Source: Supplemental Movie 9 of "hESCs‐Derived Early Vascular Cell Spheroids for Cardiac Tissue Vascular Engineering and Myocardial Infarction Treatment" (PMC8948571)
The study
The authors derive early vascular cells (EVCs) from human embryonic stem cells (line H9) and combine them, as spheroids or single cells, with cardiomyocytes in hydrogel to engineer cardiac tissue.

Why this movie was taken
It is a functional test of a 3D-bioprinted patch made of neonatal rat cardiomyocytes plus human EVC spheroids in fibrin-based hydrogel, anchored to a 1 × 1 cm plastic frame and imaged after 3 weeks in culture. Epinephrine (200 nM) was added after 3 days of culture. The patch was loaded with the calcium dye Fluo-8 AM (green, brighter when calcium rises); the dye is not specific to one cell type. Single panel, inverted fluorescence microscope, screen-recorded at 30 frames per second; no clock is printed. Scale bar 100 µm.

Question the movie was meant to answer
How does the calcium signal behave over time and across the field in a patch containing EVC spheroids?

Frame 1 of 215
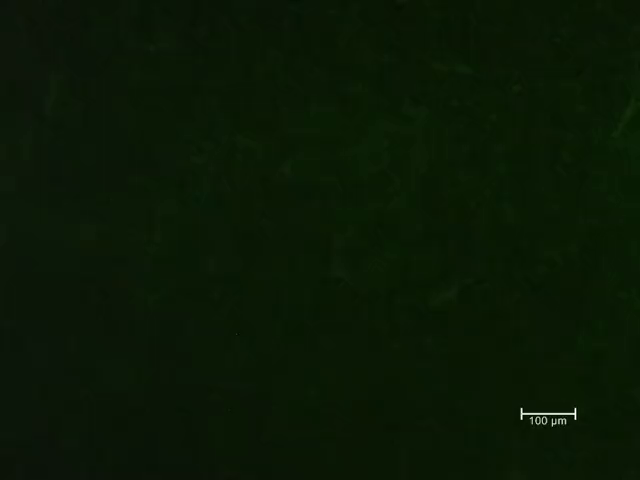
The patch is a small piece of engineered heart muscle: neonatal rat cardiomyocytes printed in fibrin with spheroids of human early vascular cells, held by a frame the tissue can pull against. In cardiomyocytes generally, each action potential opens L-type calcium channels, and the calcium that enters triggers a larger release from the sarcoplasmic reticulum through ryanodine receptors. Calcium then binds troponin and drives contraction, until SERCA and the sodium-calcium exchanger clear it. Where gap junctions link the cells, the action potential passes between them, so calcium should rise almost together across connected muscle. Vascular cells lack this beat-by-beat cycle, but they could support the muscle through secreted factors or by forming vessels. Fluo-8 can therefore test whether the tissue fires repeatedly and as one unit, though it cannot say which cell type is signalling.

At this moment the tissue is probably between beats, with cytosolic calcium near its diastolic level: Fluo-8 is faint nearly everywhere, and only a few elongated cells or strands, clearest near one edge, stand out weakly. A single dim frame could equally reflect poor dye loading or quiescent tissue; a rise and return in later frames would separate these. No spheroid can be identified here.

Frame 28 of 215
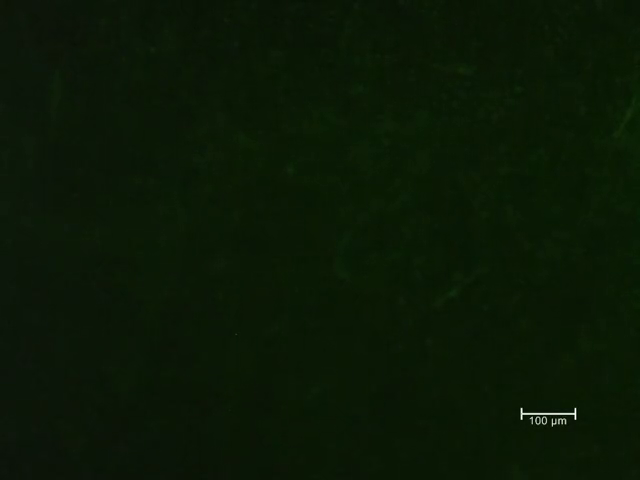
The tissue stays quiet: no calcium transient crosses the patch in these 27 frames, about 0.9 s if the recording plays in real time. Fluo-8 remains near its starting level, and the few faint elongated cells or strands keep their places and shapes, so there is no visible contraction either. They look slightly crisper now, but that is no more than video compression settling and does not indicate rising calcium.

A cardiac calcium transient typically lasts a few hundred milliseconds, so a tissue-wide beat should have shown up if one had occurred. The cardiomyocytes are therefore probably in a long diastole, with SERCA and the sodium-calcium exchanger holding cytosolic calcium low while no pacemaking cell reaches threshold. Neonatal rat cardiomyocytes often beat faster than once a second in culture, so the rhythm here may be slow or intermittent. Quiescent or poorly loaded tissue also remains possible.

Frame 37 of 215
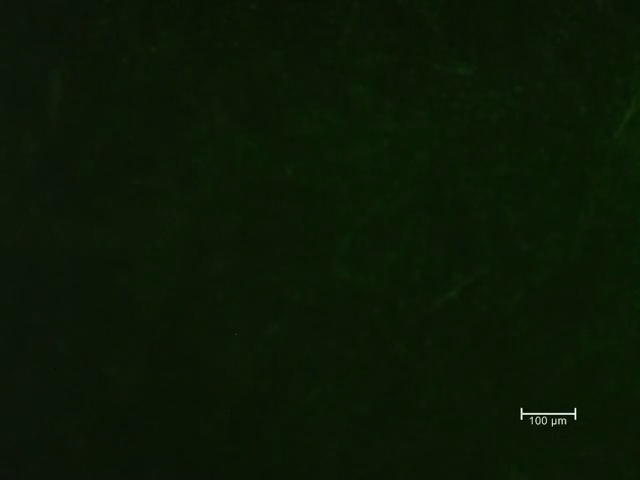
The patch is still at rest: over these nine frames (about 0.3 s in real time) neither the whole tissue nor any single cell shows a calcium rise. The faint elongated cells or strands hold their places and lengths, and Fluo-8 varies no more than the flicker between neighbouring frames. Because the upstroke of a cardiac transient usually takes only tens of milliseconds, even the start of a beat should have shown if the dye reports well here.

The silence now totals about 1.2 s, so any rhythm in this tissue has at least one interval longer than that. Nor do isolated cells flash on their own, as poorly coupled cardiomyocytes often do in culture. That fits one connected tissue waiting for a pacemaking cell to reach threshold, but equally fits inactive or weakly loaded muscle, so nothing can yet be said about coupling or the spheroids' influence.

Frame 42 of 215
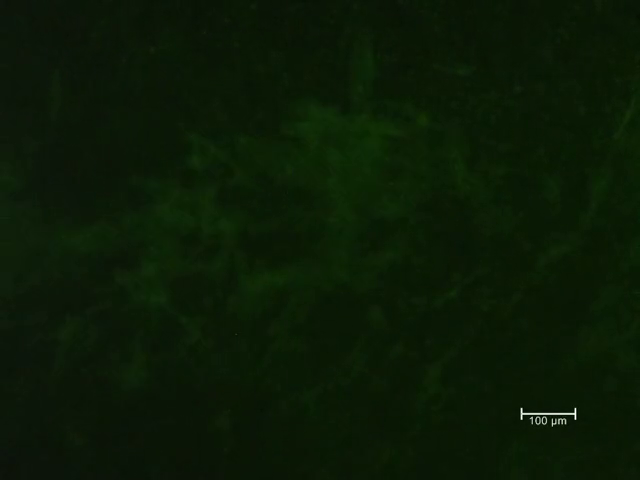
The muscle has fired: cytosolic calcium rises through a branching network of elongated cells that was dark at rest, ending a silence of about 1.2 s. This rules out wholly quiescent or unloaded tissue. Fluo-8 first brightens in strands near the edge cell noted earlier and in a few branches deeper in the field. About two frames later (roughly 70 ms) it appears across a much larger meshwork on the opposite side, and it is still strengthening in places.

That order suggests an action potential spreading from the edge strands into the meshwork through gap junctions, each cell then releasing its own calcium store. However, images repeat in near-identical pairs, so the recording probably samples too coarsely to give a conduction speed or prove a starting point. Delayed release in some cells could look similar.

The signal is patchy. Dark gaps may be gel, out-of-focus or non-firing cells; no spheroid is identifiable. Clear contraction is not yet visible.

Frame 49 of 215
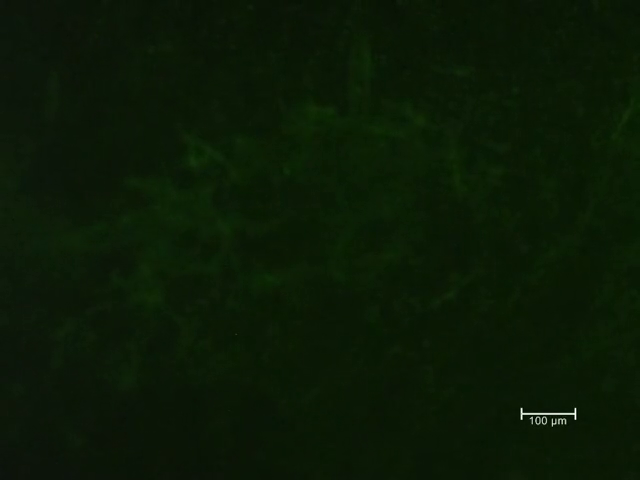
The muscle is now relaxing chemically: cytosolic calcium peaked around the last note and is falling throughout the connected network. Fluo-8 has dimmed over about 0.2 s, but much of the meshwork is still visible, so clearance is incomplete. This slow fall after a rise of roughly 70 ms is the asymmetry expected of a cardiac transient: release through ryanodine receptors is abrupt, whereas SERCA and the sodium-calcium exchanger need longer to remove the calcium. Dye buffering may stretch the tail.

The tissue also moves for the first time. The meshwork slides about 6 µm away from the edge cell, and the edge cell and short deeper strand follow by about 4 µm, so cells in between are carried along, even slightly stretched, rather than visibly shortened. A twitch lagging the calcium rise, in muscle at or beyond the far meshwork, could pull the field this way; a knock to the patch or stage remains possible.

Recovery is uneven. The broad central area fades first, while the branches beyond it and the strands toward the edge cell hold their signal longer. This does not simply repeat the order of activation, so local differences in calcium removal or depth in the gel probably contribute. The shared decline supports one coordinated beat, though not proof of gap-junction coupling.

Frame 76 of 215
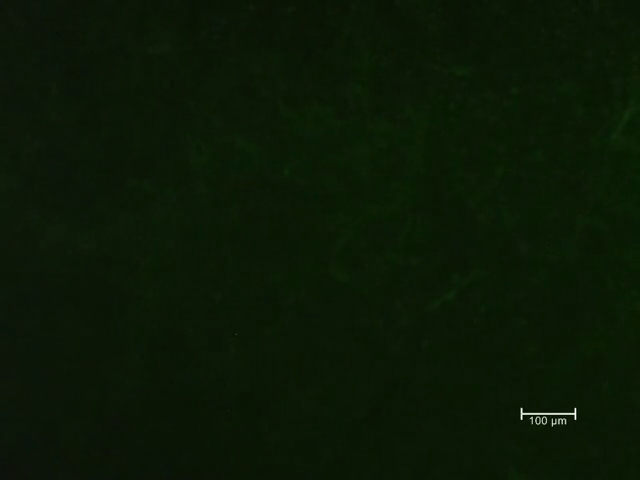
The muscle has nearly finished clearing its calcium and is back in diastole. Fluo-8 falls fastest up to about 0.3 s after the last note, then fades in a shallow tail: about a quarter of the rise remains 0.8-0.9 s after onset and a tenth at about 1.2 s. This decelerating fall is expected when SERCA and the sodium-calcium exchanger remove less calcium as its concentration drops. A transient this long is slow for neonatal rat cardiomyocytes; a cool stage, dye buffering or immature calcium stores could each contribute.

The shift of the tissue peaks about 0.1 s into this interval and largely reverses within another 0.4 s, which resembles the time course of a twitch. Near the end of the interval the whole field begins to slide the same way again, although no cell in view has fired. Muscle outside the field may be contracting at another moment, or something is moving the patch.

The network goes dark without a second rise, so there is no sign of early re-excitation or scattered spontaneous release. The edge cell and a short strand deeper in the field stay faintly visible, as they were before the beat, so part of their apparent late recovery was steady fluorescence, perhaps from heavier dye loading or non-beating cells.

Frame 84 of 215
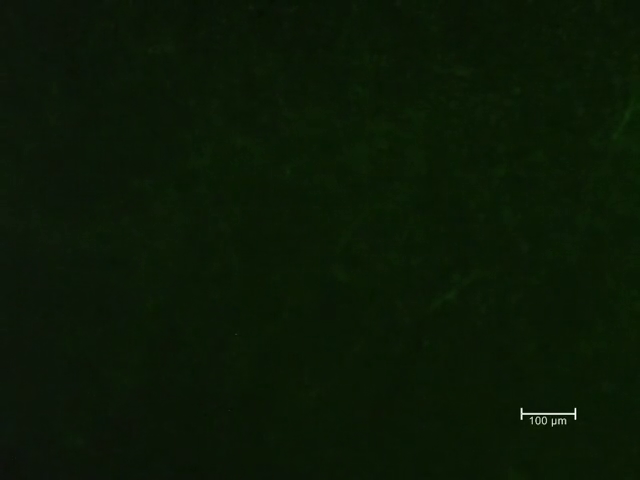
The muscle in view stays in diastole: over these eight frames (about 0.27 s in real time) no cell or strand shows a new calcium rise. The tissue nevertheless moves. The sliding that began before this interval peaks after about three frames, roughly 5 µm from rest, and has partly returned by the end, with the edge cell, the short deeper strand and their neighbours travelling together.

Because local calcium is near baseline, these cells are probably being carried passively. Muscle elsewhere in the framed patch may be contracting out of step with this field, or the stage or medium may have been disturbed; the frames cannot separate these. The edge cell and short strand keep a steady glow while they move, which supports the view that it is resting fluorescence.

About 1.5 s have now passed since the upstroke, so this interval already corresponds to fewer than roughly 40 beats per minute, if playback is real time. Only a few per cent of the calcium rise remains, so slow clearance alone probably does not explain the wait; more likely, no pacemaking cell has yet reached threshold. No scattered flash suggests leaking stores, although weak local release could be missed at this dim signal.

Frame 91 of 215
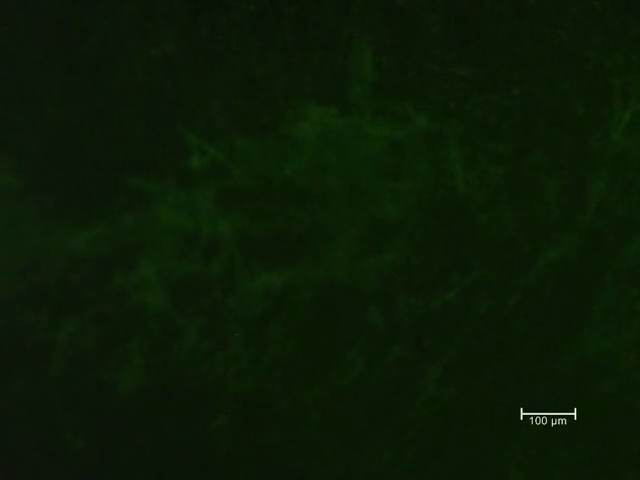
The muscle fires a second time: calcium rises again through the network after a diastole in which no cell signalled. Onset-to-onset is about 1.6 s, or roughly 38 beats per minute at real-time playback, the first measured interval. The silence at the start of the movie is compatible with this pace, but two beats cannot establish regularity.

The order of recruitment repeats. Fluo-8 first brightens in the strands near the edge cell and in branches deeper in the field, and about two frames (70 ms) later in the large meshwork beyond them. This strengthens the idea of an action potential reaching the network along a fixed, electrically coupled route, probably from the same pacemaking site, although consistently slower release in the meshwork would look alike. The site may lie outside the field.

The broad central area already begins to dim while outlying branches hold or gain signal, as in the first beat, so its early recovery looks like a stable local property. Clear shortening is still not visible.

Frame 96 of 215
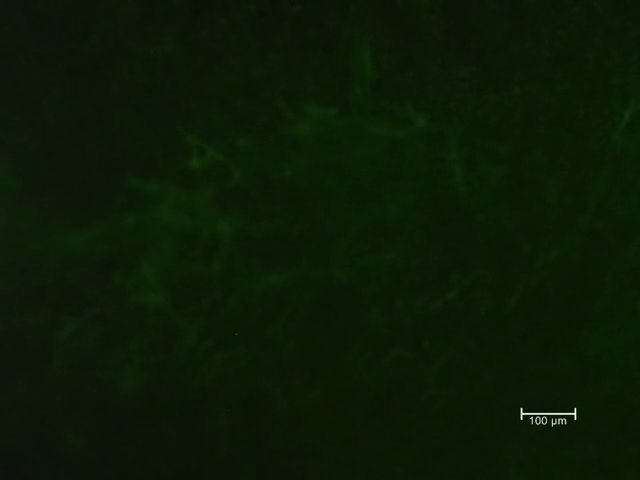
The muscle is in the early clearance phase of its second beat, a little over a third of a second after onset, as SERCA and the sodium-calcium exchanger now remove calcium faster than it is released. Fluo-8 falls gradually over these five frames (about 0.17 s), most clearly in the broad central area and the band of cells below it. The meshwork far from the edge cell, its outlying branches and the strand above the centre keep more of their signal. No cell or strand brightens anew, so nothing suggests early re-excitation.

The same central area also faded first in the first beat, so its early recovery repeats. Those cells may have shorter action potentials or faster calcium removal, but their signal is diffuse and may come from a deeper, out-of-focus layer, which would lose contrast sooner.

The network keeps its shape and position, whereas at this stage of the first beat it had begun to slide several micrometres. A calcium transient of similar size without that movement means the earlier shift is not simply this network's own twitch. No spheroid can be linked to this pattern.

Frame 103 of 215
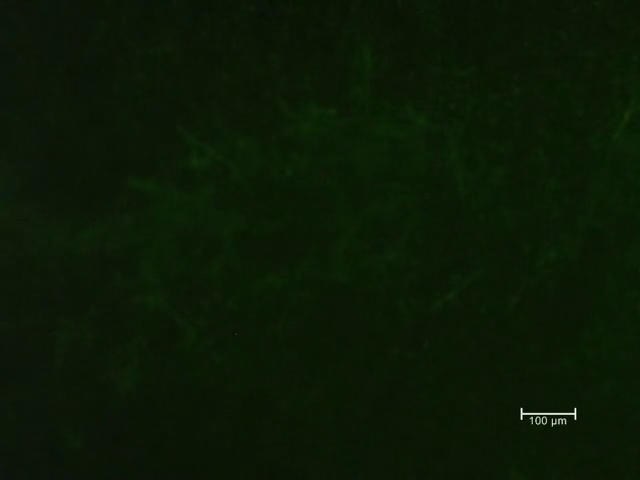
The muscle moves into the later part of clearance in its second beat, and the slower regions are now catching up. Over these seven frames (about 0.23 s), Fluo-8 falls most in the meshwork far from the edge cell, which had kept more of its signal in the last note. The strand above the centre also fades. About 0.6 s after onset, a faint outline of the network remains, so calcium is probably still slightly above its resting level.

The late-fading meshwork therefore lags rather than failing to recover: its cells complete the same cycle with a delay. Later activation, a longer action potential or slower SERCA uptake could each cause that. Most of the loss comes in the first five frames and little changes after, in keeping with the decelerating fall of the first beat.

The edge cell and the short deeper strand barely change and stand out again, supporting their glow as resting fluorescence. No new release or clear movement appears.

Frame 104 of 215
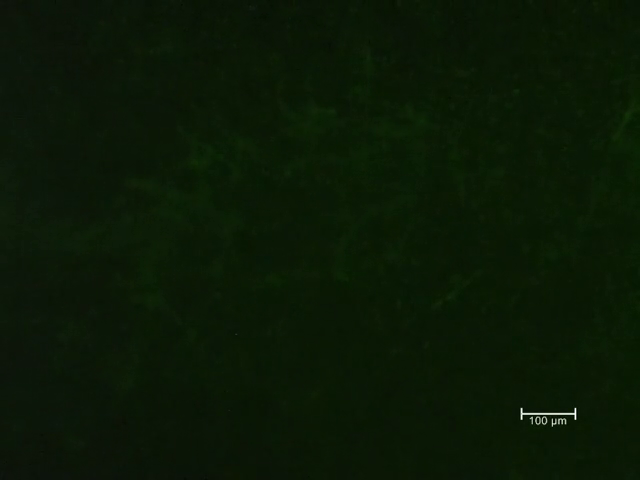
The muscle is still finishing the clearance of its second beat, but this single frame (about 33 ms) does not report how fast. Fluo-8 drops more than in any other single frame of the beat so far, in the lagging meshwork and the strand above the centre, yet also in the edge cell, whose glow has not followed the beat. SERCA and the sodium-calcium exchanger would not lower calcium in all of these at one instant, so a video compression refresh probably causes most of the step.

What remains is biologically useful: a faint outline of the meshwork is still traceable, so calcium there is probably not yet at its resting level about 0.6 s after onset. The refresh makes this beat's remaining signal look smaller than the first beat's at the same age, so the two should not be compared as faster and slower clearance. The levelling-off described in the last note may be affected too.

No cell or strand brightens, and nothing visibly shortens.

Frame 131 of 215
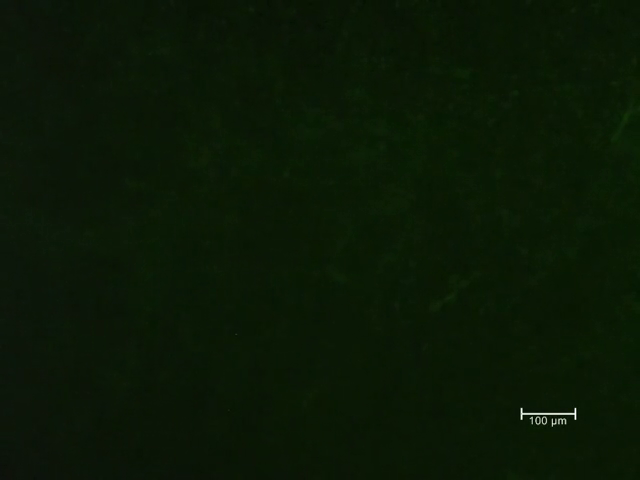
The muscle completes its second clearance and returns to diastole. Fluo-8 fades in place through the meshwork far from the edge cell and the strands above the centre, mostly during the first 0.3-0.4 s of this interval. A very faint remnant then sinks into the background, with little further change at the end. The gradual loss over many frames is as expected when SERCA and the sodium-calcium exchanger have less calcium left to remove.

About 0.5 s into this interval the whole field slides roughly 5 µm away from the edge-cell side and returns over about 0.4 s, although no cell in view has fired. The same happened late in the diastole after the first beat. Its repetition at a similar late phase makes a twitch of muscle outside the field more likely than a chance knock; if so, parts of the patch contract out of step with this network. A moving stage is not excluded.

About 1.5 s have passed since the second upstroke, close to the first interval, so a regular rhythm would bring the next beat about now. The edge cell and short deeper strand keep their resting glow.

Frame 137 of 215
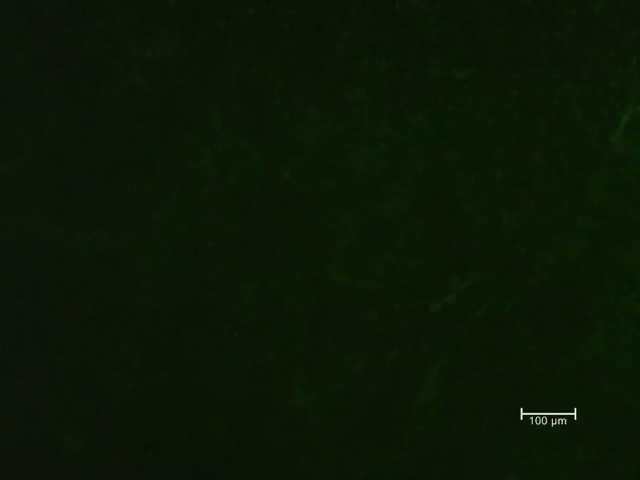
The muscle appears to be starting its third beat. After about five frames of unbroken diastole, calcium begins to rise in a few branches deeper in the field, below the centre and below the short resting strand, and faintly in a patch along the same edge as the edge cell. Fluo-8 brightens only weakly, but as elongated, cell-like shapes that were absent before and persist over the last two frames. Because those frames may be one repeated image, the next ones must confirm the upstroke.

If this is the onset, the second interval is about 1.7 s against roughly 1.6 s for the first, so the pacemaking is slow and close to regular.

The meshwork far from the edge cell is still dark, in keeping with its later recruitment in both earlier beats. The deeper branches are again among the first to respond, while the long strand leading toward the edge cell shows little clear gain yet. This probably reflects the same activation route, although a spreading action potential is not yet visible.

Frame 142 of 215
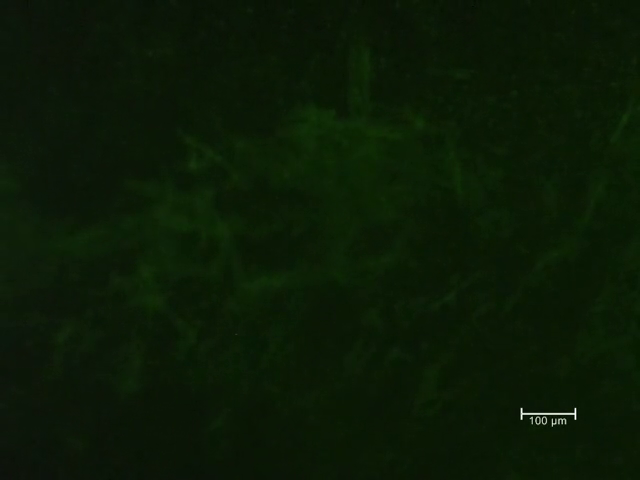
The muscle has fired its third beat, confirming that the faint rise in the last note was a true upstroke. Calcium rises through the same network as before, and the second interval stands at about 1.7 s. The pacing is therefore sustained but slow, roughly 35-38 beats per minute across the two intervals; spontaneously beating neonatal rat monolayers have been recorded at about 100 per minute (PMC3596330).

Recruitment again comes in stages. After the first faint deeper branches, Fluo-8 appears in the central area, much of the meshwork and the long strand leading toward the edge cell. About two frames (70 ms) later it reaches the strand above the centre and strengthens in the outermost meshwork. Neonatal rat ventricular tissue and monolayers conduct at about 18-24 cm/s (PMC3596330) and would cross this roughly 1.2 mm field in well under 10 ms. The stagger therefore suggests slow or winding conduction, or delayed calcium release in the later cells.

The central area already dims slightly while outlying branches hold their signal, for a third time. Shortening is still not clear.

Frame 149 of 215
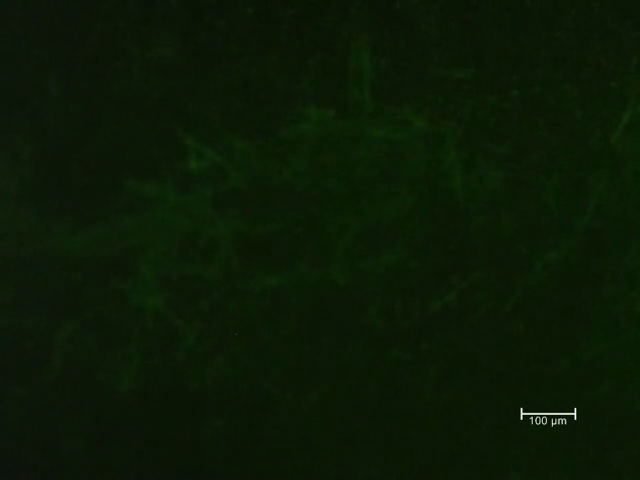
The muscle has passed the peak of its third beat and is clearing calcium, now about 0.4 s after onset. Over these seven frames (about 0.23 s) Fluo-8 falls gradually, first and most clearly in the central area, then in the band of cells below it and the long strand leading toward the edge cell. The meshwork far from the edge cell and the strand above the centre dim too, but keep more of their outline. No cell brightens anew.

This spatial order has now repeated in three beats, so it reflects a lasting difference between regions, either in calcium handling or in depth within the gel, rather than chance.

Epinephrine normally quickens both beating and SERCA uptake through β-adrenergic signalling and phospholamban phosphorylation. Neither the slow pace nor the long decay suggests a strong acute effect here; the drug may have degraded or the receptors desensitised, but this movie has no untreated comparison. Shortening is still not detectable.

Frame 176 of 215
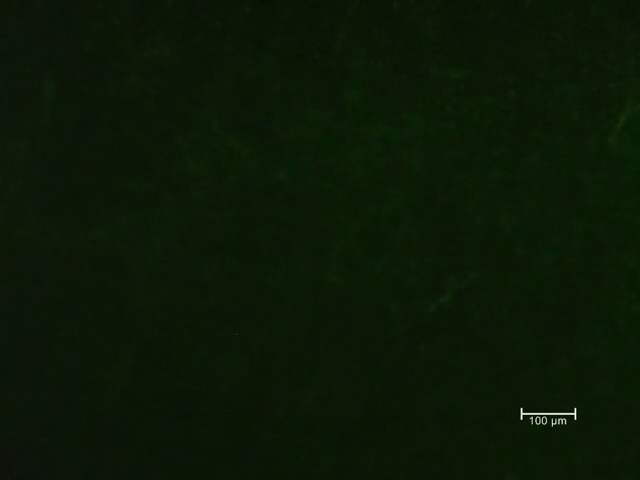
The muscle completes its third clearance and returns to diastole. Fluo-8 falls most during the first 0.3-0.5 s of this interval, then a weak remnant fades slowly. The meshwork far from the edge cell is again among the last to go dark: one forked cell there stays just traceable until about 1 s after onset. Calcium handling in developing ventricle shifts from reliance on the cell membrane to reliance on the sarcoplasmic reticulum (PMC11432613), so limited store uptake in neonatal cells may contribute to this long tail.

The signal returns close to its earlier resting level after each of the three beats, so calcium shows no obvious build-up, though small changes would be lost at this brightness. With a transient of more than 1 s in a cycle of 1.6-1.7 s, much faster pacing would probably leave clearance incomplete unless removal also sped up.

In the last few frames the whole field again begins to slide away from the edge-cell side, by about 3 µm, with no calcium rise in view. This is the third diastole in which it moves at this late phase, which again suggests muscle pulling from outside the field. The edge cell and short deeper strand keep their resting glow as they are carried along.

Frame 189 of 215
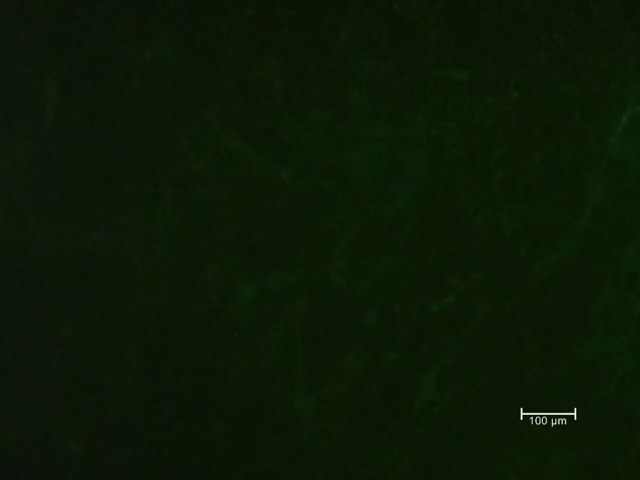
The muscle is starting its fourth beat. After about 0.35 s more of diastole, calcium rises in the branches deeper in the field, below the centre and around the short resting strand. Fluo-8 brightens there as several separate cell-like shapes within one sampling step, together with the strand leading toward the edge cell. The meshwork far from the edge cell is still dark. Just before this, the sliding of the tissue reaches about 5 µm and partly reverses, so the movement precedes the local calcium rise rather than following it.

The third interval is about 1.7 s, after roughly 1.6 and 1.7 s, so the pace stays near 35-38 beats per minute. A steady interval with the same early region each time favours one dominant pacemaking site over competing ones. Its cells probably depolarise slowly through diastole until they reach threshold; neonatal cardiomyocytes commonly keep some of this automaticity. Because the early branches appear together, the site itself cannot be located and may lie outside the field or focal plane; muscle that contracts earlier elsewhere would fit that. No spheroid is identifiable near them, so the rhythm cannot be tied to the EVCs.

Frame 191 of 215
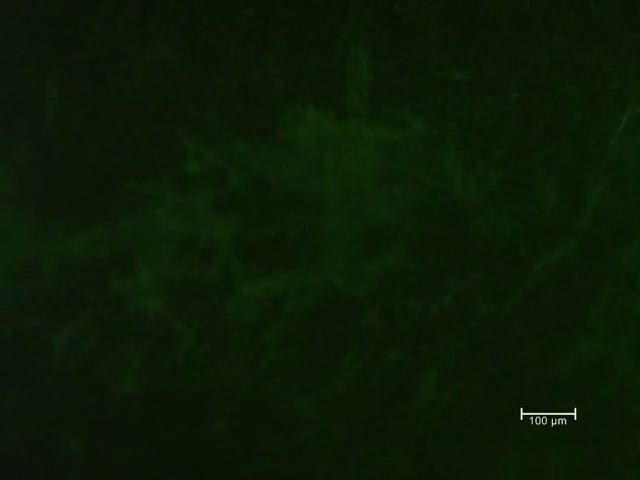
The fourth beat now spreads from the early deeper branches into the rest of the network. Calcium rises within one frame (about 33 ms) across the central area and much of the meshwork far from the edge cell, over several hundred micrometres that were dark just before. One frame later Fluo-8 strengthens in the outermost meshwork branches, and the strand above the centre becomes distinct. Video compression may blur so short a step, but that strand also came late in the third beat.

The same regions respond in much the same order, with no obvious dropped region or failed conduction. Cells pacing themselves independently should drift apart as the interval varies between about 1.6 and 1.7 s, yet the meshwork still follows the early branches by only a few frames. This is the strongest evidence so far for coupling within this field, probably through gap junctions, although a shared driver outside the field is possible. Shortening is not evident, and no spheroid is identifiable.

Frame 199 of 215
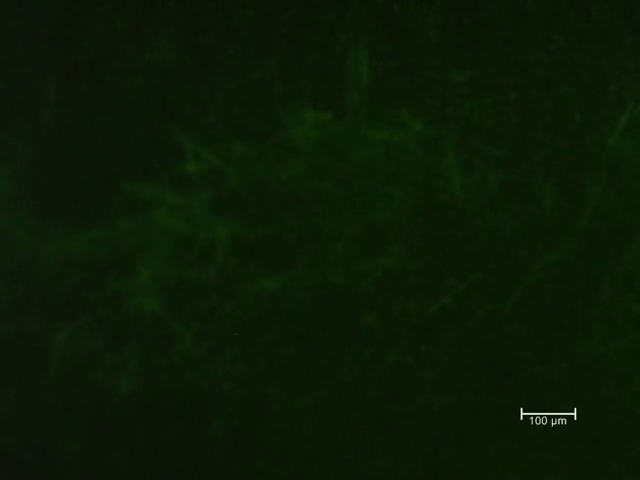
The muscle has passed the peak of its fourth beat and is clearing calcium, about 0.4 s after onset. Fluo-8 falls over these eight frames (about 0.27 s), most in the broad central area, then in the band of cells below it and the strand leading toward the edge cell. The meshwork far from the edge cell holds its signal at first and is only modestly dimmer by the end; the strand above the centre also persists.

The deeper branches that fired first have lost about half or more of their rise, while the late-recruited meshwork remains near its peak, so activation timing probably explains part of the recovery order. It does not explain the centre, which rose with much of the meshwork yet fades sooner, for the fourth time. Shorter action potentials, faster calcium removal or a deeper, out-of-focus layer remain possible there.

As in the first beat, the meshwork begins to slide away from the edge cell during this phase, by about 4 µm, while the edge cell follows by about 2 µm. Tissue between them is pulled rather than visibly shortened, so the force probably arises at or beyond the far meshwork. The second and third beats had similar transients without this shift. No region obviously alternates strong and weak beats, suggesting that stores refill adequately at this slow pace.

